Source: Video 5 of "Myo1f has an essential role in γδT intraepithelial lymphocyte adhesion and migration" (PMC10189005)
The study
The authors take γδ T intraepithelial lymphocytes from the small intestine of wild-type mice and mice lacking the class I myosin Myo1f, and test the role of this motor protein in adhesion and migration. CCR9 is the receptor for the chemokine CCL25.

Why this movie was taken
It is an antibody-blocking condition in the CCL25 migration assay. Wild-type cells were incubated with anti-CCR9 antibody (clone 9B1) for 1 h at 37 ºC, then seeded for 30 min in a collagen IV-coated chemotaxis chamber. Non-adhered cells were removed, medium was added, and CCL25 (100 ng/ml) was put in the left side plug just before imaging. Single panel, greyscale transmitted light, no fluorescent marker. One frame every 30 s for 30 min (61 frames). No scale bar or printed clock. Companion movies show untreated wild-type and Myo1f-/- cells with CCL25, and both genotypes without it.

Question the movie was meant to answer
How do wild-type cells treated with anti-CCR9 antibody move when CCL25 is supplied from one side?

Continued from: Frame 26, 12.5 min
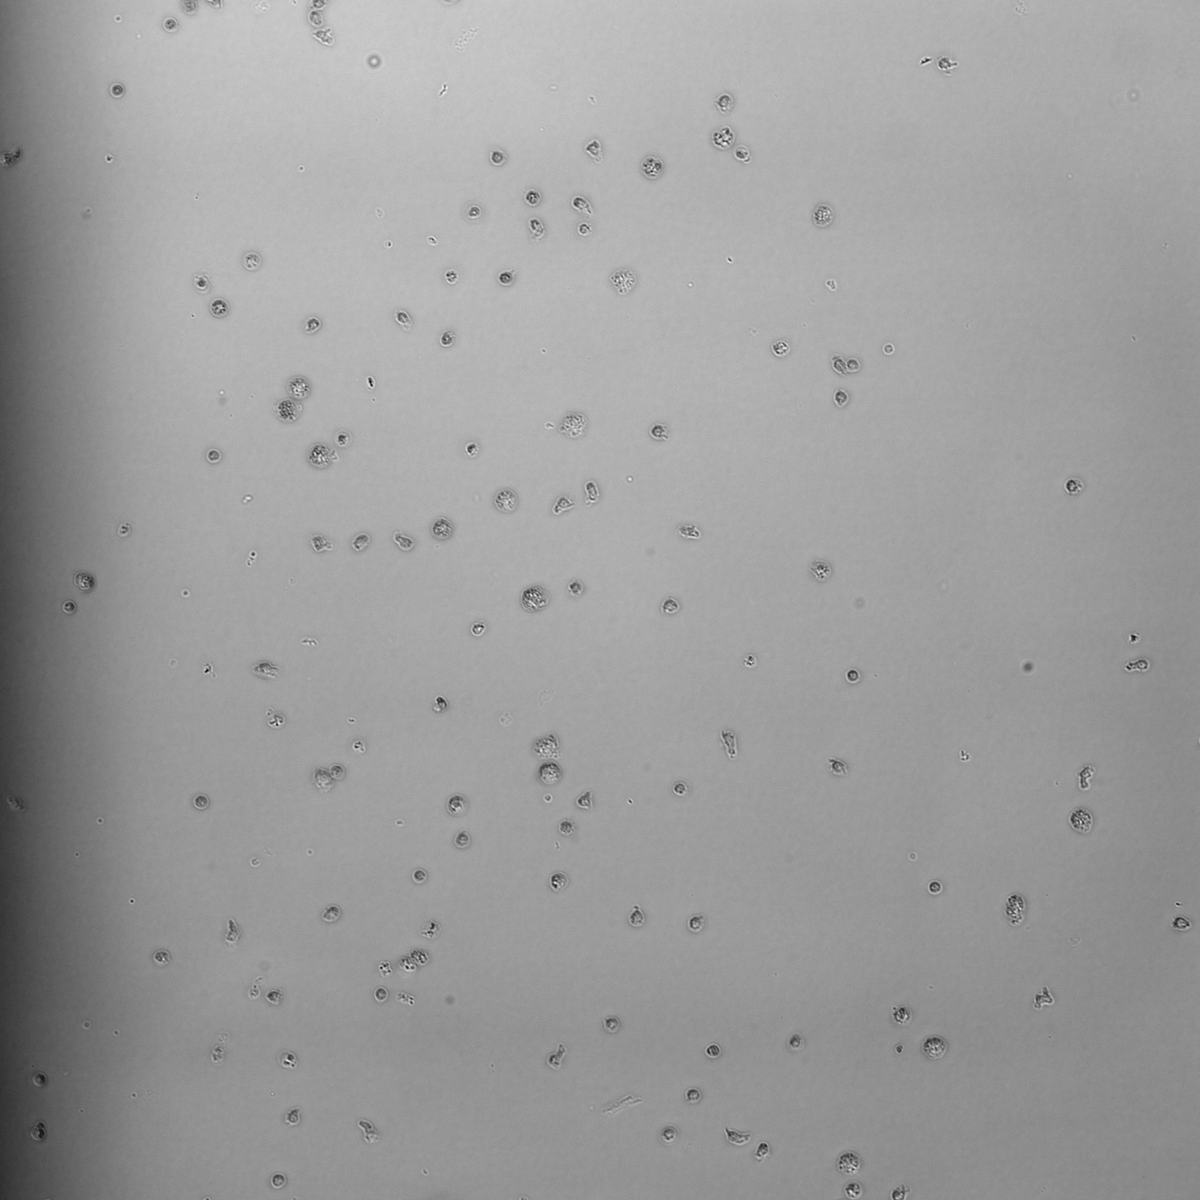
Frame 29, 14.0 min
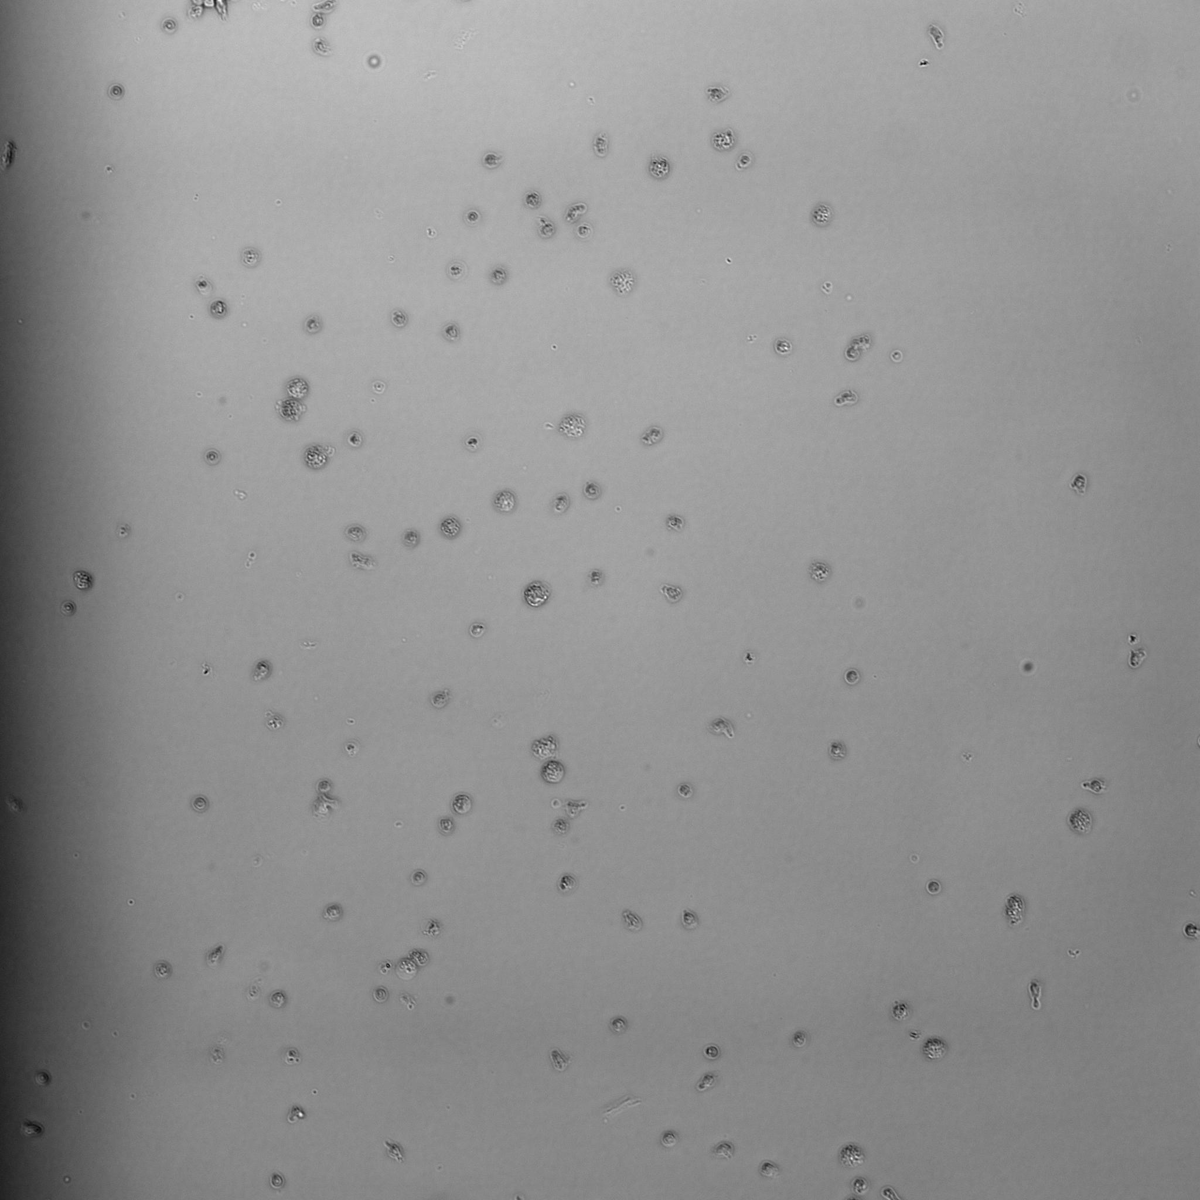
The lymphocytes still crawl freely, and each cell keeps setting its own heading. In a row of three cells left of centre, the cell nearest CCL25 travels about two body widths away from the source in 90 s and passes its middle neighbour, which hardly moves. A cell in the lower left goes about 1.5 body widths obliquely toward the source with a tapered tail behind it, as expected of a contracting uropod. Another low cell heads away.

Front competition is visible in one lymphocyte beside a large granular cell: it stretches, splits into two processes, then rounds up about one body width closer to CCL25. Probably rival actin-rich fronts pulled apart until contraction retracted them. The touching pair swings from side by side to lying across the axis, and its larger member spreads into lobes.

The large granular cells fall into two groups, which probably differ in their hold on collagen: several have not moved since the start, while others have crept about two to three body widths away from CCL25 without ever polarising. Weak flow acting on loosely held bodies could do that, but it cannot explain moves toward the source by cells with a front and tail. The mixed headings of these crawlers still fit weakened CCR9 guidance, without proving it.

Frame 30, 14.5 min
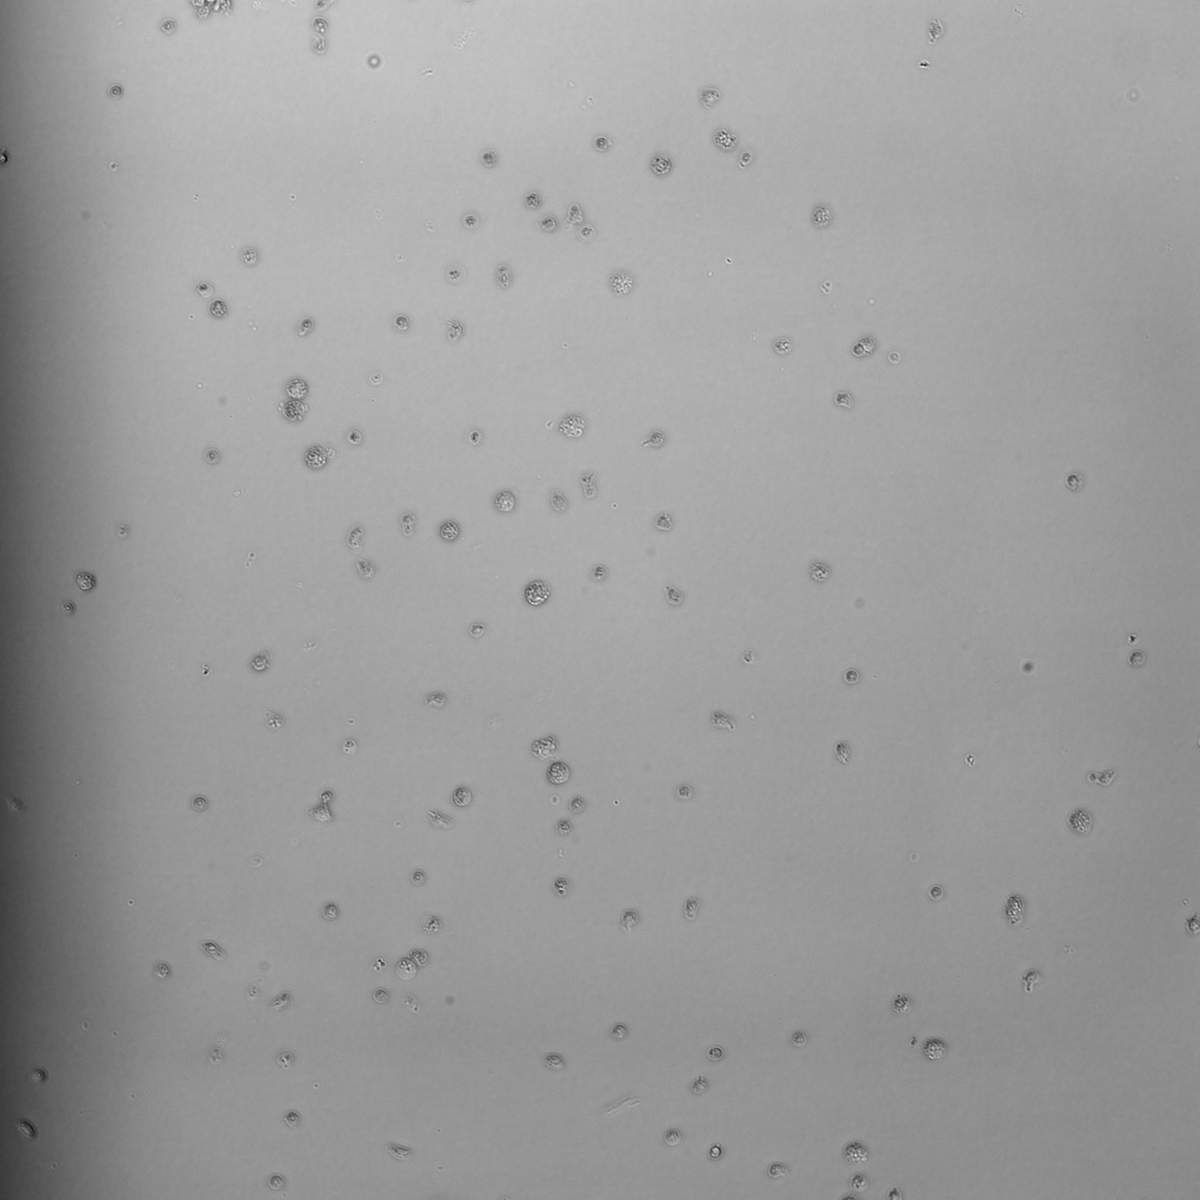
In these 30 s the lymphocytes mostly rebuild their shape rather than travel: cells polarise, turn or round up faster than they relocate. In the lower left, one long cell swings its axis by about 90° while its centre barely shifts, and a nearby round cell stretches almost in place. The round cell touching a large granular cell also draws out, with a ragged end that may be filopodia or retraction fibres. Meanwhile another cell higher up shortens into a compact body. Such fast, unsynchronised switching suggests local competition between actin-driven protrusion and myosin contraction rather than a shared cue.

The touching pair stays joined through a narrow neck, while its lower member pulls in two side lobes and becomes a fan facing away from its partner, probably one broad front replacing rival ones.

Few cells advance even one body width: one left of centre crosses the axis and another moves slightly toward CCL25. Thirty seconds is too short to judge guidance.

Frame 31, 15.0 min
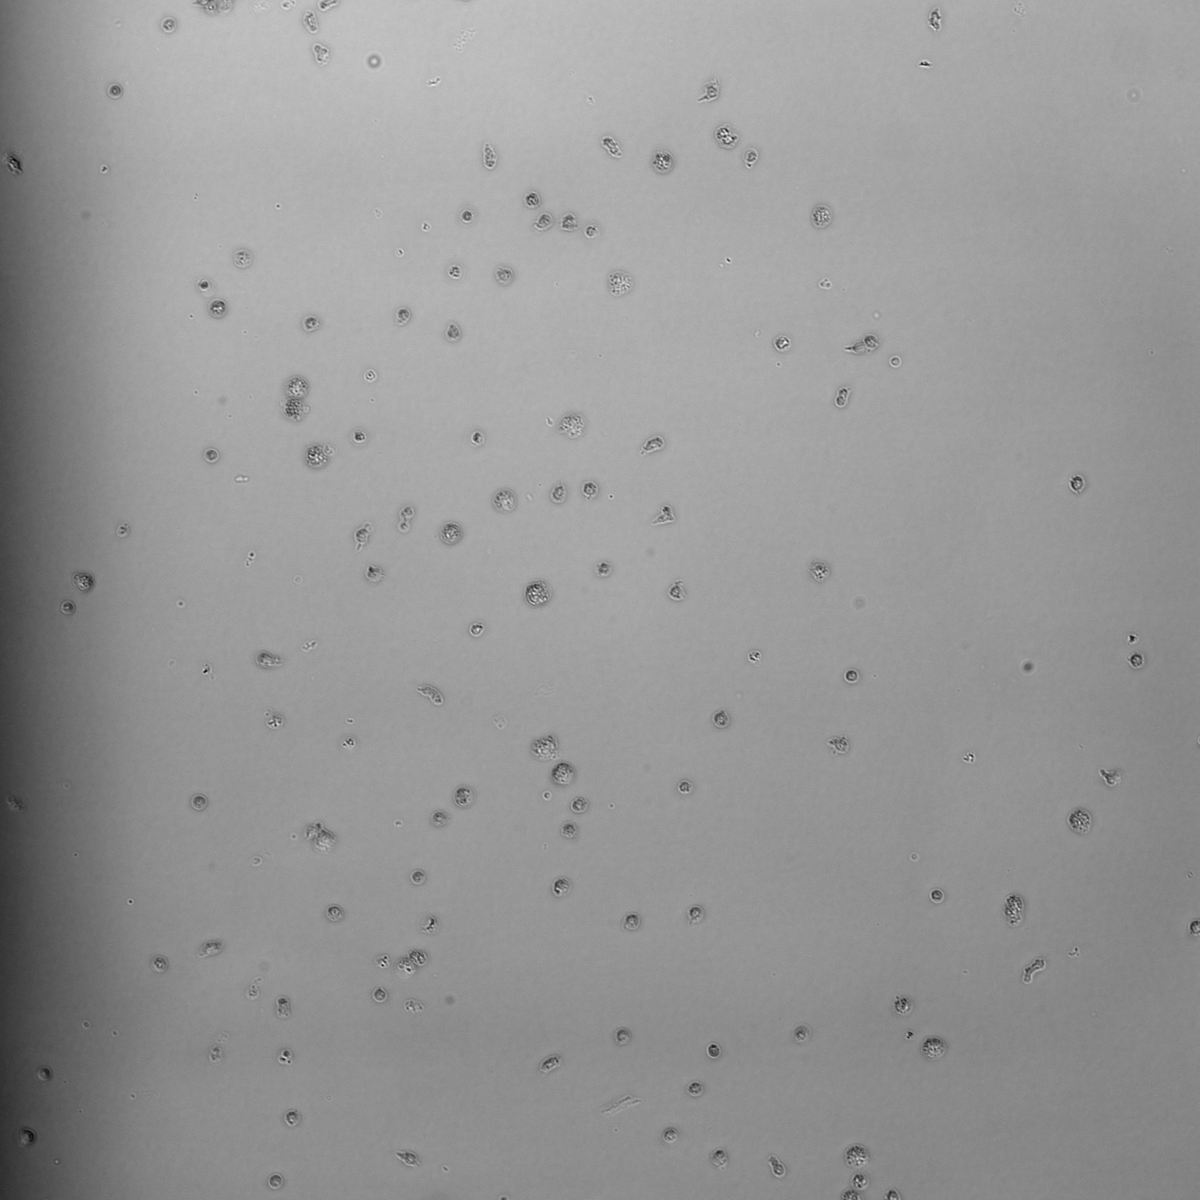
The touching pair moves again, which supports reading the fan at 14.5 min as a dominant front. In 30 s both cells travel more than one body width the way the fan faced, roughly across the CCL25 axis. The trailing cell catches up, the narrow neck between them disappears, and they end pressed together. Probably the larger cell's broad actin-rich front won over rival lobes, while cell-cell adhesion and rear contraction brought the smaller partner along.

Elsewhere the lymphocytes still switch shape independently. Two compact cells in the upper part of the field stretch along different axes, and so does one in the left part, while the long cell to the right of the pair and another near the centre round up with little travel. In the lower left, one elongated cell swings its axis sharply in place. This rapid repolarisation shows the cytoskeleton remains active, but the new axes share no orientation toward CCL25.

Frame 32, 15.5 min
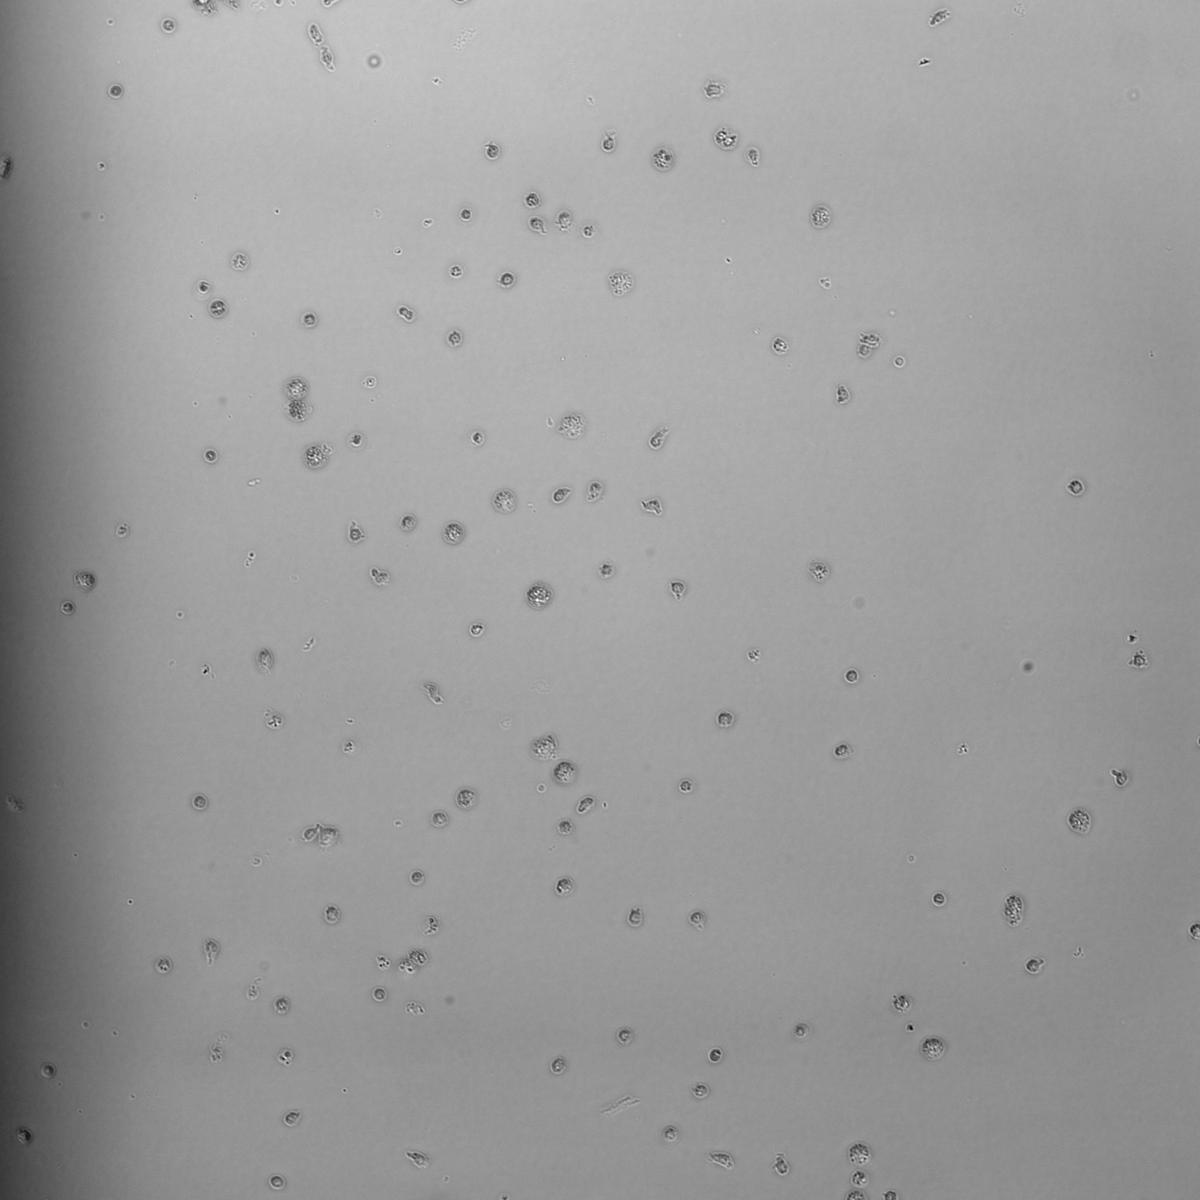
The polarised state is short-lived in many of these lymphocytes, which probably explains why they cover so little ground. Two cells in the upper part of the field that had stretched by 15.0 min are round again 30 s later, and a long two-lobed cell at lower right also compacts. Others elongate at the same time: a round cell below the centre, another near the lower edge and one at upper left. Contraction probably collapses each front before its adhesions mature, and each cell keeps its own timing.

Two elongated cells in the left part swing their axes by about 90° while their centres hardly move; one ends with a ragged tapered process, perhaps a retracting rear. The touching pair stops advancing, and a cleft reopens between its members, leaving a narrow contact, so its dominant front was brief.

One cell right of centre moves nearly a body width obliquely toward CCL25, but the new axes share no orientation, so this single move is not evidence of guidance.

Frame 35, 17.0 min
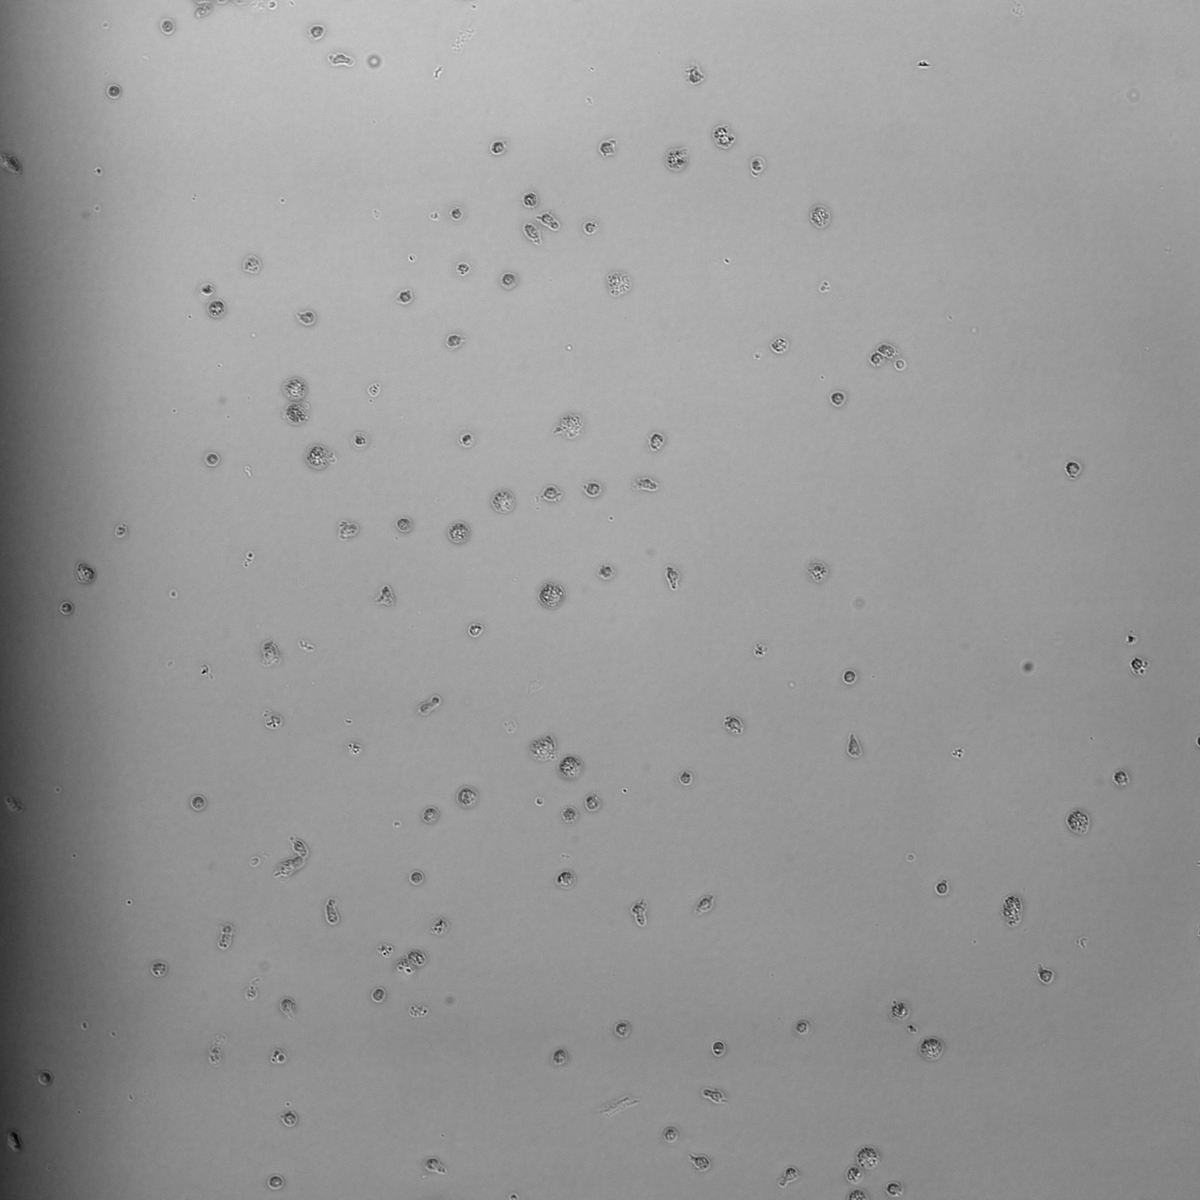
The lymphocytes often pass through a round state when they change direction, so rounding up seems to be part of repolarisation as well as failed crawling. One elongated cell left of centre is compact for about a minute, then stretches along an axis roughly 90° from its old one with little displacement. Another lower down goes from long to round, long and round again within 90 s. Probably contraction dismantles the old front and rear, freeing actin to build a front elsewhere.

The touching pair regains speed: its members change from side by side to a curved chain and travel about two and a half body widths, obliquely toward CCL25, still joined. By contrast, two cells lying end to end near the top separate, so such contacts are reversible.

Headings remain mixed: one upper cell moves obliquely toward the source, while several shift about one body width across the axis. One large granular cell creeps away from the source while its neighbours stay put. That difference does not rule out flow: weak fluid movement would displace a loosely held body and leave its better attached neighbours where they are.

